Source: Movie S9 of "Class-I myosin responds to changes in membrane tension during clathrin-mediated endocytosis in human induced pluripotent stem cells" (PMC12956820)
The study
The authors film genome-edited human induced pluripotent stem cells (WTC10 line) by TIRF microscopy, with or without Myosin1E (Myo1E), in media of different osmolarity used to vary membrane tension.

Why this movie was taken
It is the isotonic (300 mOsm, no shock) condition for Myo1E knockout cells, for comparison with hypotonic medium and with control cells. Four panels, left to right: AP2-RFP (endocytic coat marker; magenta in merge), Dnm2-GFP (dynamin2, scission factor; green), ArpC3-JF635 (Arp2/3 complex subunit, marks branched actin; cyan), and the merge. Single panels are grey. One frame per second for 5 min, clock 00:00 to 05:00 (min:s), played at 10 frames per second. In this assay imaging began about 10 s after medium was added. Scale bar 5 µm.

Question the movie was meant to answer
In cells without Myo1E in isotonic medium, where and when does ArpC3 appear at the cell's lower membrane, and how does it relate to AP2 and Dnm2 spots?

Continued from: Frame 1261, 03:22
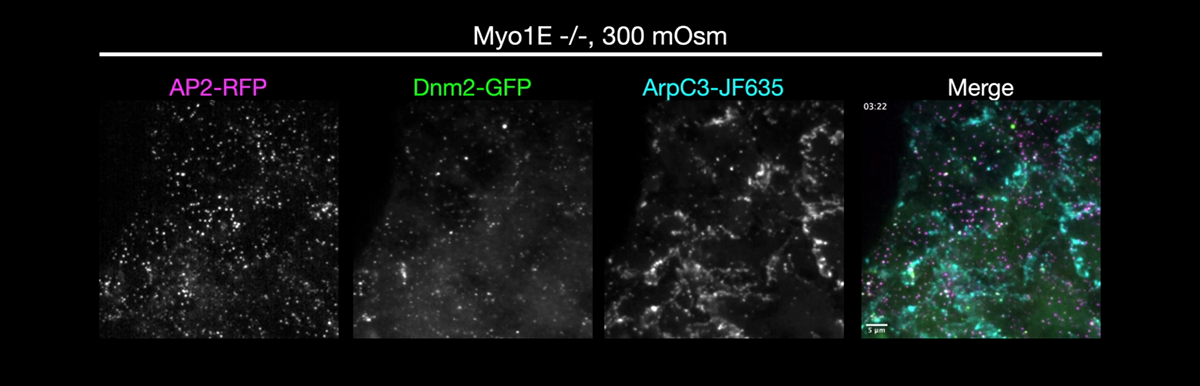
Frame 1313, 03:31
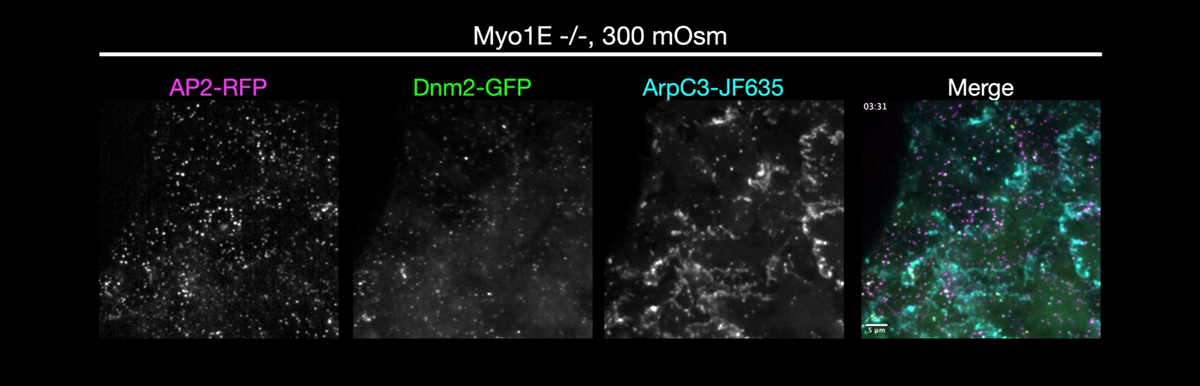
The dynamin assembly near the top of the cell, which was brightening earlier, begins to unload. Its compact Dnm2 spot is steady to about 03:25, then declines, keeping roughly 60 percent of its signal at 03:31, while a Dnm2 spot nearby and the elongated cluster toward the cell edge remain. A slow rise followed by a drop starting within seconds is what scission would produce, but the loss is not complete here, and dynamin could also be falling off an intact neck or leaving several pits in turn. A compact ArpC3 spot lies in the same place and falls by nearly half over the same seconds, so in these Myo1E-deficient cells Arp2/3 still accompanies this dynamin and declines with it.

The nearby Dnm2 spot that persists, in the ArpC3-poor area, also has a compact ArpC3 spot, but there ArpC3 dims by about a quarter while dynamin holds. The two proteins can therefore arrive together and leave separately. The brighter isolated ArpC3 spot beside the mottled patch persists without a Dnm2 burst, making a brief endocytic event less likely there. The hooked band and mottled patch keep their layout, still consistent with anchored branched actin.

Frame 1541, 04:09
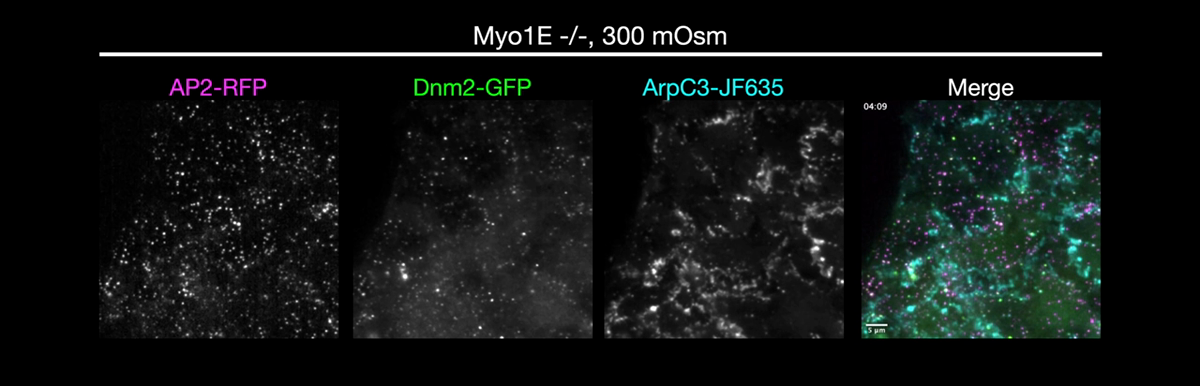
Arp2/3 is being lost and rebuilt at individual sites while the larger network stays anchored. The isolated ArpC3 spot beside the mottled patch fades and is gone by about 03:50, so it lasted some 45 seconds and was not a permanent fixture. Without a clear Dnm2 burst, it could be a non-endocytic actin assembly or an endocytic site whose dynamin went undetected. The patch's compact edge spot also fades by about 03:50. Nearer the cell edge, a short ArpC3 bar becomes a small ring, suggesting actin around a membrane fold or protrusion. The hooked band reshapes again.

Dynamin and Arp2/3 gather together at another site: between the mottled patch and the hooked band a Dnm2 spot grows from about 03:35, and a compact ArpC3 spot builds on it from about 03:45, both still bright at 04:09 with AP2 at the same place. In the ArpC3-poor area beyond the patch the order is different, because ArpC3 drains almost completely by 04:09 while most of the dynamin stays. The spot near the top of the cell finishes unloading its dynamin by about 03:50.

Dynamin is also accumulating in the elongated cluster near the cell edge, where Dnm2 brightens progressively beside AP2 and ArpC3. Such a gain over tens of seconds fits recruitment at several pits better than a single scission event, and argues against simple stalling.

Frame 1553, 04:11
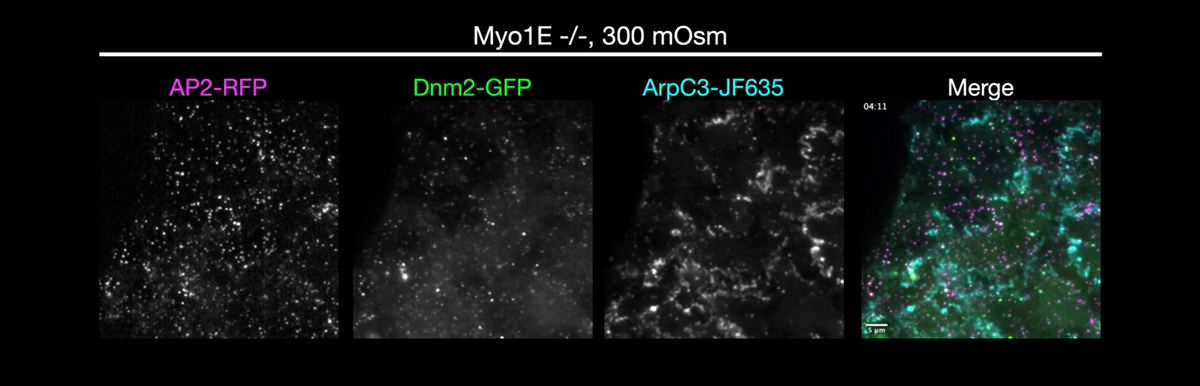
Neither the endocytic sites nor the branched actin network changes detectably over these two seconds. The elongated Dnm2 cluster near the cell edge stays bright beside AP2 and dense ArpC3, so its long build-up has not yet ended in the abrupt loss expected if its pits were cut free together. A slight rise in diffuse ArpC3 at 04:10 spans the field and reverses, so it is not Arp2/3 recruitment.

The Arp2/3 structures do keep their fine shapes: the small ring near the cell edge retains its dim centre, and a winding strand above the hooked band keeps each bend. Such stable curved outlines suggest that Arp2/3 follows the borders of membrane folds, protrusions or cell contacts, though TIRF shows only the part near the glass. Filaments could still be turning over within these unchanged outlines.

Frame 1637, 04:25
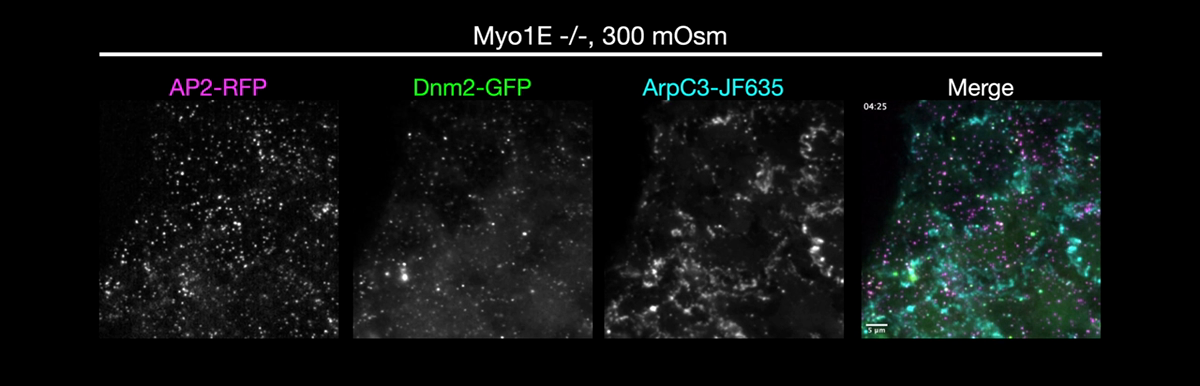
Dynamin is still being added at the elongated cluster near the cell edge, but unevenly. Its lower Dnm2 spot grows brighter and more compact over these 14 seconds while the upper one stays smaller, and a separate Dnm2 spot toward the edge strengthens. Neighbours gaining at different rates supports several pits loading dynamin independently, though accumulation on a non-endocytic membrane structure remains possible. None has yet shown the rapid loss expected after scission.

The Dnm2 spot between the mottled patch and the hooked band gains further, nearing its peak by about 04:23, and keeps the compact ArpC3 spot in the same place at a steady level, with AP2. Arp2/3 thus reached its plateau before dynamin did. In the ArpC3-poor area beyond the patch, the long-lived Dnm2 spot collapses between about 04:18 and 04:25, some ten seconds after its ArpC3 had gone. Without Myo1E, then, dynamin can load on top of established branched actin, and can also be cleared once that actin has dispersed.

The hooked band stays anchored. Its upper ArpC3 bars thicken and draw closer together without a matching Dnm2 rise, which probably reflects local branched-actin remodelling at membrane folds or contacts rather than endocytic recruitment.

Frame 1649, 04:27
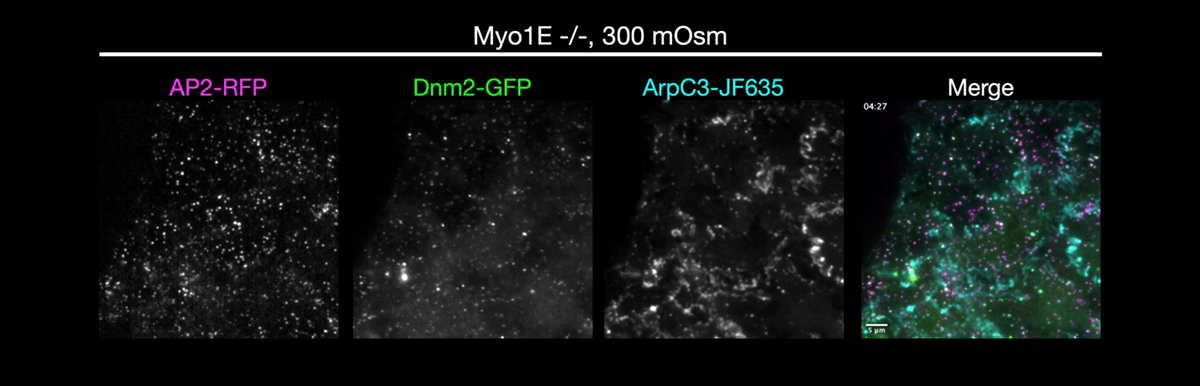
Neither the endocytic sites nor the branched actin network changes clearly over these two seconds. At the elongated cluster near the cell edge, the lower Dnm2 spot stays compact and bright, the upper one stays smaller, and the separate spot toward the edge persists. The unequal dynamin loads are therefore not momentary flicker, and no pit there has shown the abrupt loss expected after scission. The Dnm2 spot between the mottled patch and the hooked band is also still bright above its compact ArpC3 spot.

Arp2/3 likewise holds its pattern: the thickened upper bars of the hooked band stay separate, and the small ring keeps its dim centre. A slight rise in diffuse ArpC3 around 04:26 spans the field and reverses, so it is not recruitment. The bars' recent thickening has thus lasted rather than spreading along the band, which probably reflects branched actin maintained at separate membrane sites, although two seconds cannot exclude slow spreading.

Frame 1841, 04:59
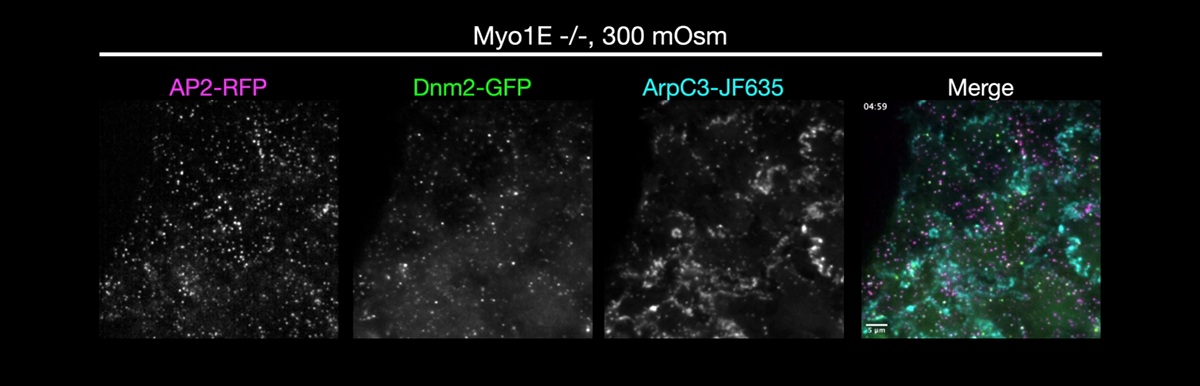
The elongated dynamin cluster near the cell edge finally unloads. Its lower Dnm2 spot stays bright to about 04:38, fades from 04:43 and is a small remnant by 04:54, while the upper spot persists and AP2 and ArpC3 remain around it. A decline over some 10 to 15 seconds fits several pits finishing in turn, or dynamin dispersing without scission, better than one sharp cut.

Smaller sites clear dynamin with Arp2/3 present. Between the mottled patch and the hooked band, Dnm2 falls from about 04:30 and is nearly gone by 04:43, and the compact ArpC3 spot under it declines several seconds later. Nearer the cell interior, a short Dnm2 bar builds on an ArpC3 bar, is strongest around 04:43 and by about 04:50 has shrunk to a compact Dnm2 spot that remains, while the ArpC3 weakens.

The hooked band and small ring stay anchored. Across these five minutes without Myo1E, most ArpC3 signal lies in large, locally remodelling membrane structures, yet a substantial share of the bright dynamin events between them carry a compact ArpC3 spot that tends to build before or with dynamin and outlast it, with exceptions in both directions.

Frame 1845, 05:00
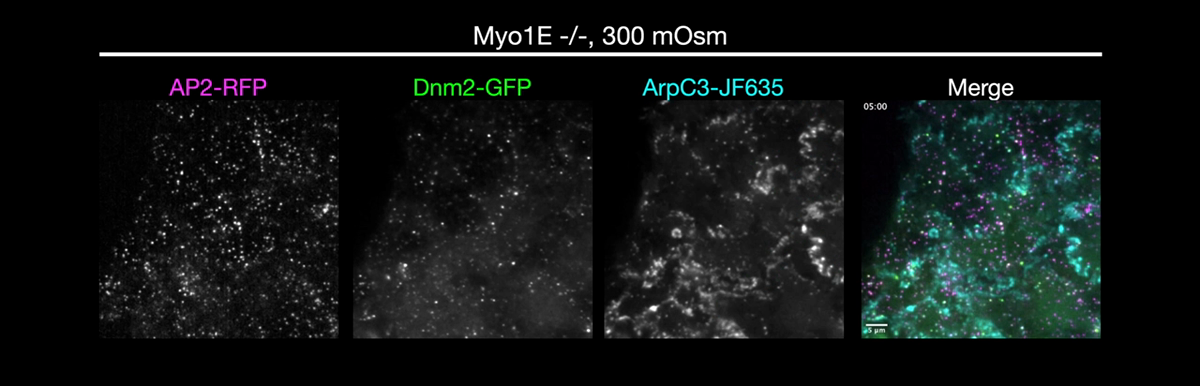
Endocytic sites and the branched actin network hold steady over this last second: AP2 and Dnm2 spots keep their places, and the hooked band and small ring keep their outlines. A slight rise in diffuse ArpC3 spans the field, so it is not Arp2/3 recruitment.

The closing state still shows the proteins in different combinations. Many pits carry AP2 alone, as expected of coats that have not reached the dynamin stage. A few sites between the bands have AP2 and Dnm2 together with no evident ArpC3, and a compact ArpC3 spot next to the hooked band has no obvious Dnm2. The dense AP2 cluster has survived with ArpC3 now mostly on one side, fitting a long-lived coat beside a separate actin structure. Without Myo1E in isotonic medium, pits remain plentiful after five minutes and dynamin still reaches some of them, although presence alone does not show that internalisation is efficient.

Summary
Clathrin-coated pits form on the lower membrane of these Myo1E-deficient stem cells: AP2 marks the coats, dynamin2 arrives at some of them, and Arp2/3 nucleates branched actin. Pits stayed plentiful from 00:00 to 05:00, about 450 AP2 spots in view at any time, with Dnm2 at fewer. Dynamin behaved variably. Some Dnm2 spots were lost within seconds (about 02:25–02:37), as scission would produce, though dynamin falling off would look similar; one near the top of the cell fell over some 15 seconds from 03:25. Others lasted a minute or more: two bright assemblies between the ArpC3 bands dispersed by about 03:10, and an elongated cluster near the cell edge gained Dnm2 until after 04:25, then unloaded between 04:43 and 04:54.

Most ArpC3 formed micrometre-long bands that neither travelled nor disappeared. They remodelled in place: the hooked band arched around an AP2 cluster by 01:11, then broke into separate bars, and a small ring formed near the cell edge by 04:09. Branched actin was probably renewed at anchored folds, protrusions or cell contacts. Between the bands, compact ArpC3 spots came and went with dynamin.

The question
Without Myo1E in isotonic medium, ArpC3 is present throughout, mainly in bands and patches much larger than pits. Between them, it is recruited to many dynamin sites. Of 205 bright, transient Dnm2 events in ArpC3-poor membrane, a little under half gained more ArpC3 than 95 percent of nearby comparison spots. On average ArpC3 began to rise before the main Dnm2 rise, was highest around the Dnm2 peak and lasted about 10 seconds longer. Clear examples are the site that fired at 02:10–02:29 as AP2 fell, and those at 02:45–03:20 and 03:35–04:43. ArpC3 can also leave before dynamin (by 04:09 at one site), and many events show none. AP2 spots without dynamin carry ArpC3 no more often than chance. In unmodified stem cells with the same tags, Arp2/3 also arrives late and about 30 percent of events lack detectable actin (PMC9217951).

A control cell in the same medium (Movie S8) shows similar ArpC3 bands, a similar share of ArpC3-positive dynamin events and similar timing. Losing Myo1E therefore does not abolish coupling here. One cell of each kind, with separately scaled displays, cannot exclude a smaller effect on amount or timing, and within the bands pit-associated Arp2/3 cannot be separated from background actin.

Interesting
1. Arp2/3 sits in rows of puncta, and one short bar becomes a ring that lasts from about 04:09 to 05:00. It may outline a protrusion or membrane fold; the ring is clear, its identity a guess. Imaging a membrane dye, a junction marker and ArpC3 in three dimensions, then washing in the Arp2/3 inhibitor CK-666, would test what anchors it and whether it needs continued nucleation.

2. Bright Dnm2 assemblies with no AP2 centred on them persist from about 01:38 and disperse by 03:10, each on its own ArpC3 spot; at one the ArpC3 opens into a ring by 02:29. They could be clathrin structures that have lost AP2, clathrin-independent carriers, or dynamin-rich tubules with branched actin. Persistence and shared position are fairly certain, identity unknown. Labelling clathrin, caveolin and endophilin, with correlative electron microscopy, would distinguish these.

3. A dense AP2 cluster beside the hooked band survives five minutes, visited by Dnm2 mainly before about 01:20, and ArpC3 partly encloses it at 01:11. It may be a flat clathrin plaque, with moderate confidence. Integrin β5 labelling, platinum-replica electron microscopy and Arp2/3 inhibition would test this and whether actin maintains it.

